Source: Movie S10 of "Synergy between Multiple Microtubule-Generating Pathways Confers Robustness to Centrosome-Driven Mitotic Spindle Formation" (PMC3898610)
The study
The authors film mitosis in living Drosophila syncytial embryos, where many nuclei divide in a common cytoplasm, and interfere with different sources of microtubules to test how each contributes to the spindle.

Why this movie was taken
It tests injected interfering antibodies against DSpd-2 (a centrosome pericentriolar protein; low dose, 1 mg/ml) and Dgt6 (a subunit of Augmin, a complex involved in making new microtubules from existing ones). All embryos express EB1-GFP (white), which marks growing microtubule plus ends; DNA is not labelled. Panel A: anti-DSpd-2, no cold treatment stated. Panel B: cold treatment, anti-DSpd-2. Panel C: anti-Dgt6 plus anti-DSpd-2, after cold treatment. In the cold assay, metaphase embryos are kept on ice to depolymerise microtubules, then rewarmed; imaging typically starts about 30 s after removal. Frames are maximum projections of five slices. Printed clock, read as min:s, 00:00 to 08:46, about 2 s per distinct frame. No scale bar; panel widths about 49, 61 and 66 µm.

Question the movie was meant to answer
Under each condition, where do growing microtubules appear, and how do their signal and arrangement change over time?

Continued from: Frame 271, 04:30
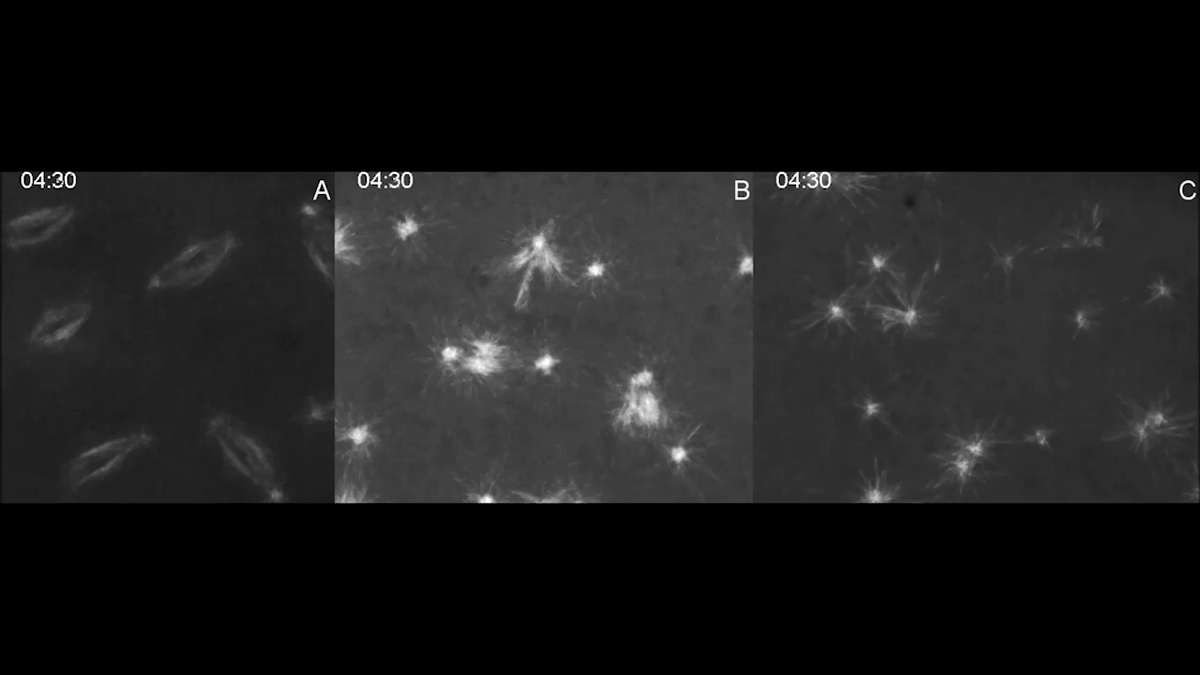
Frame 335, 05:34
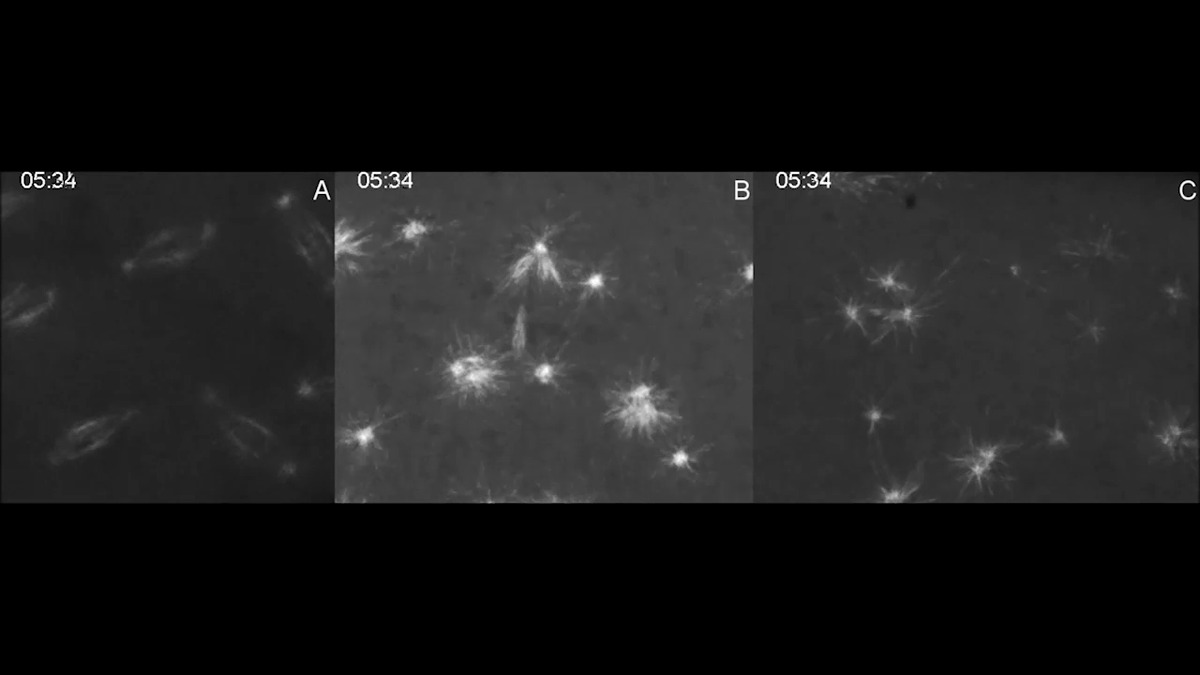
The DSpd-2-inhibited embryo in B is losing cohesion between its microtubule bundles and the poles. One prong of the uppermost fan separates between about 04:50 and 05:10, then travels away as a free bundle about 7 µm long, tapered toward the pole it left and splayed ahead. Its far tip moves at about 5 µm per minute, from about 10 to 15 µm from that pole. The bundle still carries EB1 without a visible centrosome, so growth there is probably chromosome-supported and Augmin-amplified. Plus-end-directed motors, growth ahead with loss behind, or a pull from the asters it is approaching could move it. The two other patches gather around their nearer foci as monopolar-looking rosettes, and both pairs of poles close by about another 1 µm.

With Dgt6 also targeted, C's upper-left pair closes by about 3 µm, and a third aster, joined by fibres, is drawn in too, giving a triangle. Inward force therefore acts between more than two poles.

In A, the spindles fade out of step: the lower-right one loses over half its body signal and lengthens from about 14 to 16 µm, while the upper one stays near 12-13 µm. No separating halves or midzone appear, so this is not clear anaphase.

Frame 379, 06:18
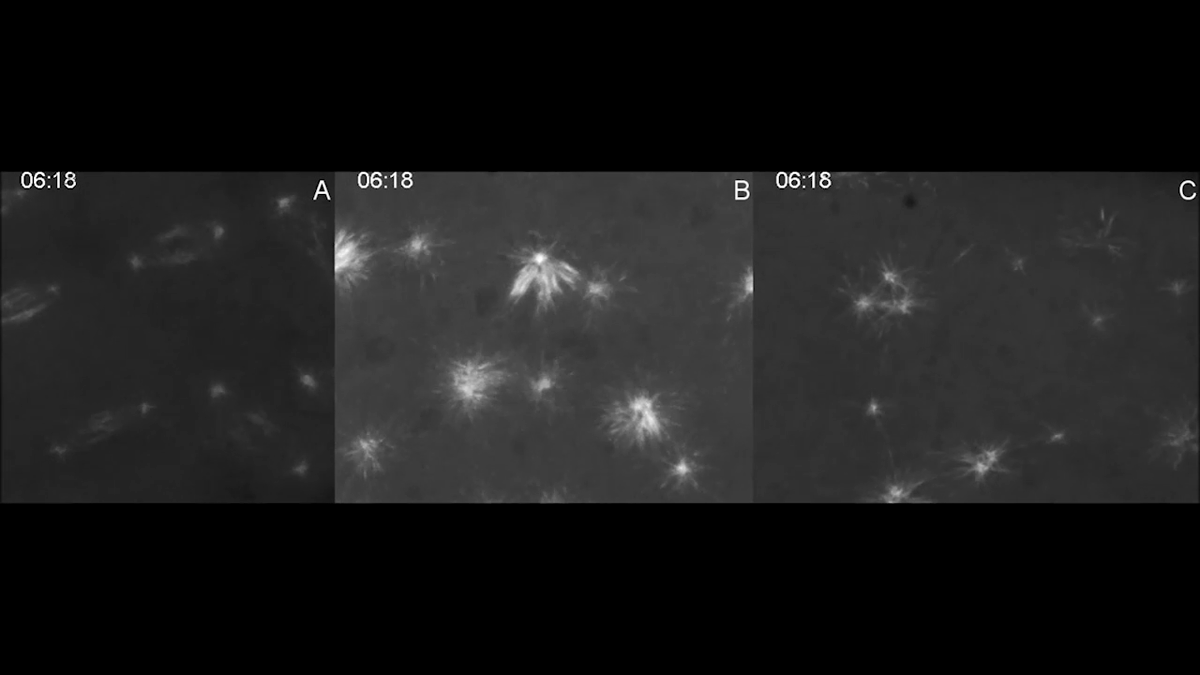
The DSpd-2-inhibited embryo in B shows that its uppermost pole carries bundles on several sides. Middle and right-hand prongs appear within about 4 s, around 05:56, just as the free bundle vanishes and neighbouring aster cores dim together. That is too abrupt and too widespread for assembly, so the imaged plane has probably shifted and revealed tapered bundles already converging on this centrosome, which strengthens the half-spindle reading. Until then the free bundle keeps moving, reaching about 16 µm from its old pole, and from about 05:40 fine fibres link its splayed front to the central pair's right aster. That aster may be capturing and pulling it; its disappearance does not show depolymerisation. The two rosettes stay monopolar-looking, and the central pair draws in to about 11-12 µm.

With Dgt6 also targeted, C's triangle keeps contracting, its lower side shortening from about 8 to 6 µm. The merged left central asters extend fibres toward two neighbours without clear closure, so contact alone may not generate enough pull.

In A, spindle bodies keep fading. The compact polar foci all sharpen together at about 06:12, a focus change rather than renewed nucleation. The lower-right poles reach about 17 µm apart, but no other spindle lengthens as far and anaphase is not evident.

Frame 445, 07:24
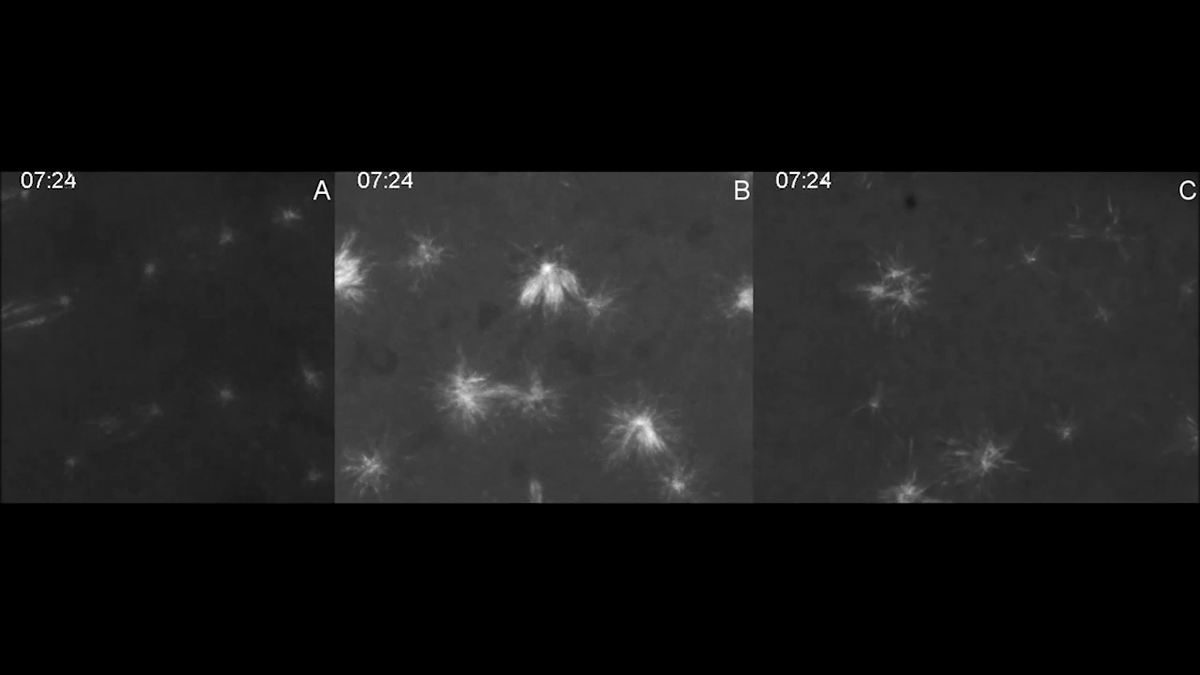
The DSpd-2-inhibited embryo in B is reconnecting its chromosome-side microtubules to the opposite poles. In the central pair, a strand leaves the left rosette by about 06:36, nears the right aster by 06:50 and thickens into a bridging bundle by 07:02, as the pair closes by about 1 µm, to 10 µm. Growing ends, perhaps amplified by Augmin along a few captured astral microtubules, probably built it; so this rosette's monopolar look was not a fixed end state. The uppermost fan condenses into three thick, tapered bundles, and its right-hand one is linked to the neighbouring aster by about 07:12, giving a crooked, unequal bipolar arrangement.

With Dgt6 also targeted, C builds no such bundles. Its triangle keeps contracting, to sides of about 4 µm by 07:24, with three cores still distinct and joined by short fibres, consistent with sustained inward pull.

In A, the upper and both lower spindles lose almost all visible fibres while their pole pairs remain in view. Because both ends of each stay in the imaged slices, disassembly, or detachment of the body from its poles, is likelier than focus alone. Fibres persist in the spindle at the field edge, so the loss is not simultaneous. The lower-right poles hold at about 17-18 µm, the upper ones at 12 µm, so no coordinated anaphase elongation is seen.

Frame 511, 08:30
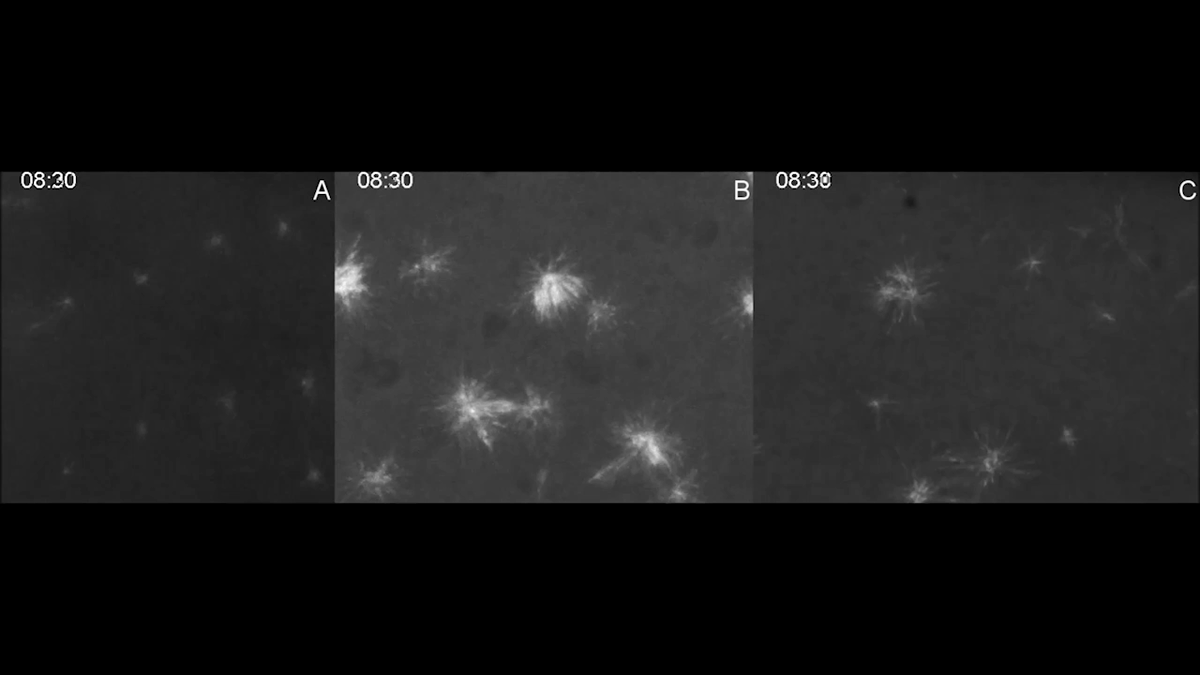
The DSpd-2-inhibited embryo in B is maintaining chromosome-side bundles while reworking their polar links. The central pair's bridge persists, and its poles close by only about 1 µm, so that link is stable. The uppermost pole's three bundles merge from about 07:46 into one compact, many-stranded fan, probably by crosslinking. Its connection to the neighbouring aster thins and breaks intermittently, so the unequal bipolar arrangement I described was not secured. The right-hand rosette pushes out an arm, faint at 07:44 and clear at about 8 µm by 08:00, reaching about 10 µm from its core by 08:30. This resembles the earlier escaping bundle, though the arm is still attached; plus-end growth or outward motor forces on chromosomes could drive it.

With Dgt6 also targeted, C's triangle contracts more slowly to sides of about 3 µm, its three cores still resolvable within one tight cluster with rays on all sides. The poles are thus drawn together without fusing or forming a spindle between them.

In A, the field-edge spindle's fibres also fade, mostly after 07:56, leaving the one pole that is in view. The lower-right poles settle back from about 18 to 16 µm and the lower-left ones also close by 1-2 µm, so the earlier lengthening did not lead to division.

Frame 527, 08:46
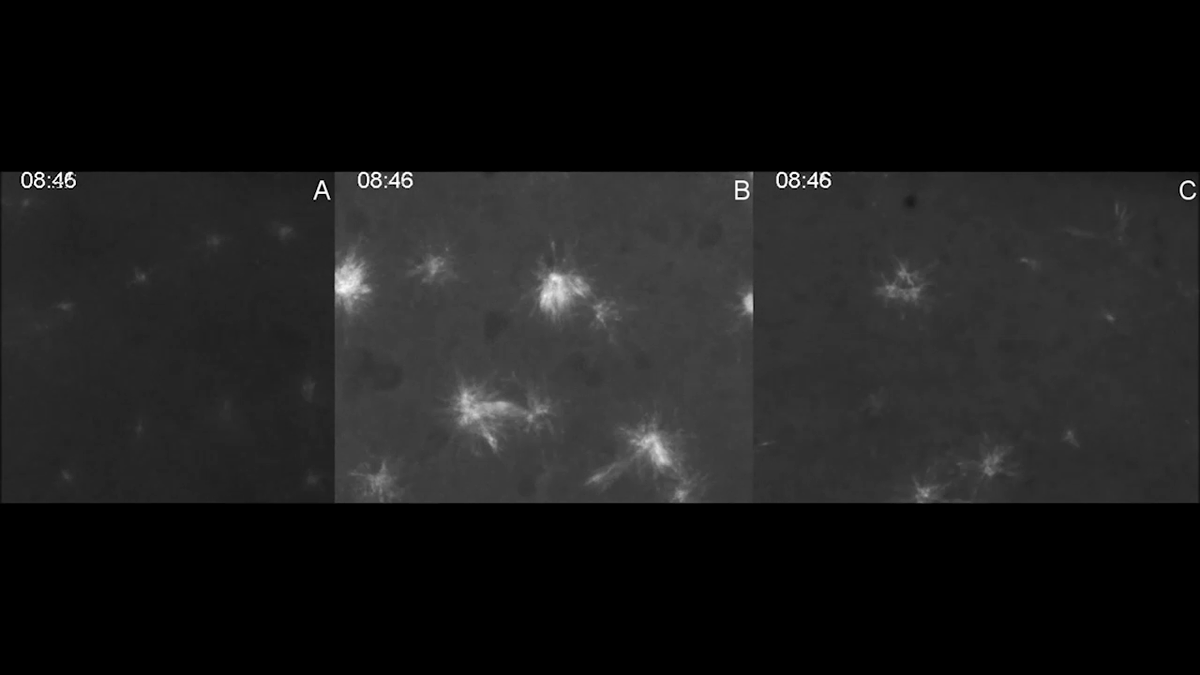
The DSpd-2-inhibited embryo in B ends with dense bundles still growing but unevenly attached to its poles. The central pair's bridge persists and bows into an arch with its poles about equally far apart, so it carries no obvious net pull. The uppermost fan's right-hand bundle again nearly meets the neighbouring aster, consistent with repeated, weak capture. The right-hand rosette's arm stays attached, about 10 µm long, without escaping.

With Dgt6 also targeted, C's contracted triangle loses its long rays, leaving short, EB1-rich branches around a darker middle, its cores still about 3 µm apart. The poles may therefore be clustered around shared chromosomes. Other asters dim too, and the whole cluster blurs and returns around 08:38, so focus could contribute. No B-like bundles formed in C during the movie, which fits Augmin amplifying chromosome-side growth, though this is one embryo each.

A retains faint polar foci at unchanged spacing, with no visible anaphase; their persistence in view favours disassembly or detachment of the spindle bodies over focus alone, without proving it.

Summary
In these syncytial embryos, spindle microtubules come from centrosomes, from chromatin, and from Augmin-driven branching off existing microtubules. With DSpd-2 inhibited and no cold, A built bipolar spindles around its nuclei by 01:14. From about 04:30 their fibres faded, one spindle after another, leaving pairs of polar foci and no visible anaphase.

After cold, B regrew asters first. From about 00:10 it added dense growth between paired foci, probably around chromosomes. These patches became bundles by 01:14 and joined the poles unevenly, giving a near-spindle (03:38), a fan-shaped half-spindle, rosettes, a bundle that broke free (about 05:00) and a late bridge (07:02).

With Dgt6 also targeted, C regrew asters but no comparable patches. Sparse fibres linked neighbouring asters by 01:38, and linked poles then drew together, two pairs to about 3 µm by 04:30 and three poles into a tight cluster by 08:30. Augmin therefore probably amplifies chromosome-side growth into bundles, which centrosomal microtubules alone did not replace.

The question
The movie answers this partly. Where growth appears is clear: A grows weakly from centrosomes (00:00), then throughout bipolar spindles (01:14, 02:58) that later fade. B grows from foci (00:00), then also in patches between them (00:26, 01:14), which brighten until about 02:18 and persist as bundles to the end (06:18, 08:46). C grows almost entirely from asters (00:00 to 02:58), whose linked members converge (06:18) as signal falls overall (08:46).

The sources are less certain. DNA and centrosomes are unlabelled, weak chromatin-driven growth in C could hide among astral rays, and the focus shifts at about 05:56 in B and 06:12 in A. Each condition is one embryo. Companion films help: what appears to be the untreated cold control regains dense growth between its foci within about 20-30 s and keeps its poles apart, whereas anti-Dgt6 alone shows only sparse growth there, from about 90 s.

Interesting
1. Linked poles in C closed from about 15 to 3 µm in four and a half minutes, whereas B's central pair went from about 16 to 10 µm in over seven. Inward force probably acts in both, and bundles between the poles may slow it. In the anti-Dgt6 companion film some pairs also closed, one by about two-thirds, while others held. I am sure of the closure, but not of its cause. Kinesin-14 Ncd is proposed to pull poles inward in this embryo in prophase (PMC3069073); inhibiting it, with chromosomes and centrosomes labelled, would test it here.

2. In B, a 7 µm bundle left its pole (about 05:00) at about 5 µm per minute and sent fine fibres to another aster before leaving view; a rosette later extended a 10 µm arm (08:30). Chromosome-side bundles may persist without a pole and be moved by plus-end motors, growth or capture by a second aster. The movement is clear; its mechanism is a guess. Labelling kinetochores and inhibiting chromokinesins would help.

3. No anaphase was visible in any panel for nearly nine minutes, although a companion uninjected embryo goes from intact nuclei to telophase in under four. In B and C, poor attachment may keep the spindle checkpoint active, but A's bipolar spindles also failed to divide. There, one pair of poles lengthened from about 14 to 18 µm and then relaxed, while the others stayed shorter. My confidence is moderate, because DNA is unlabelled. Cyclin B and histone reporters, with and without Mad2, would test it.

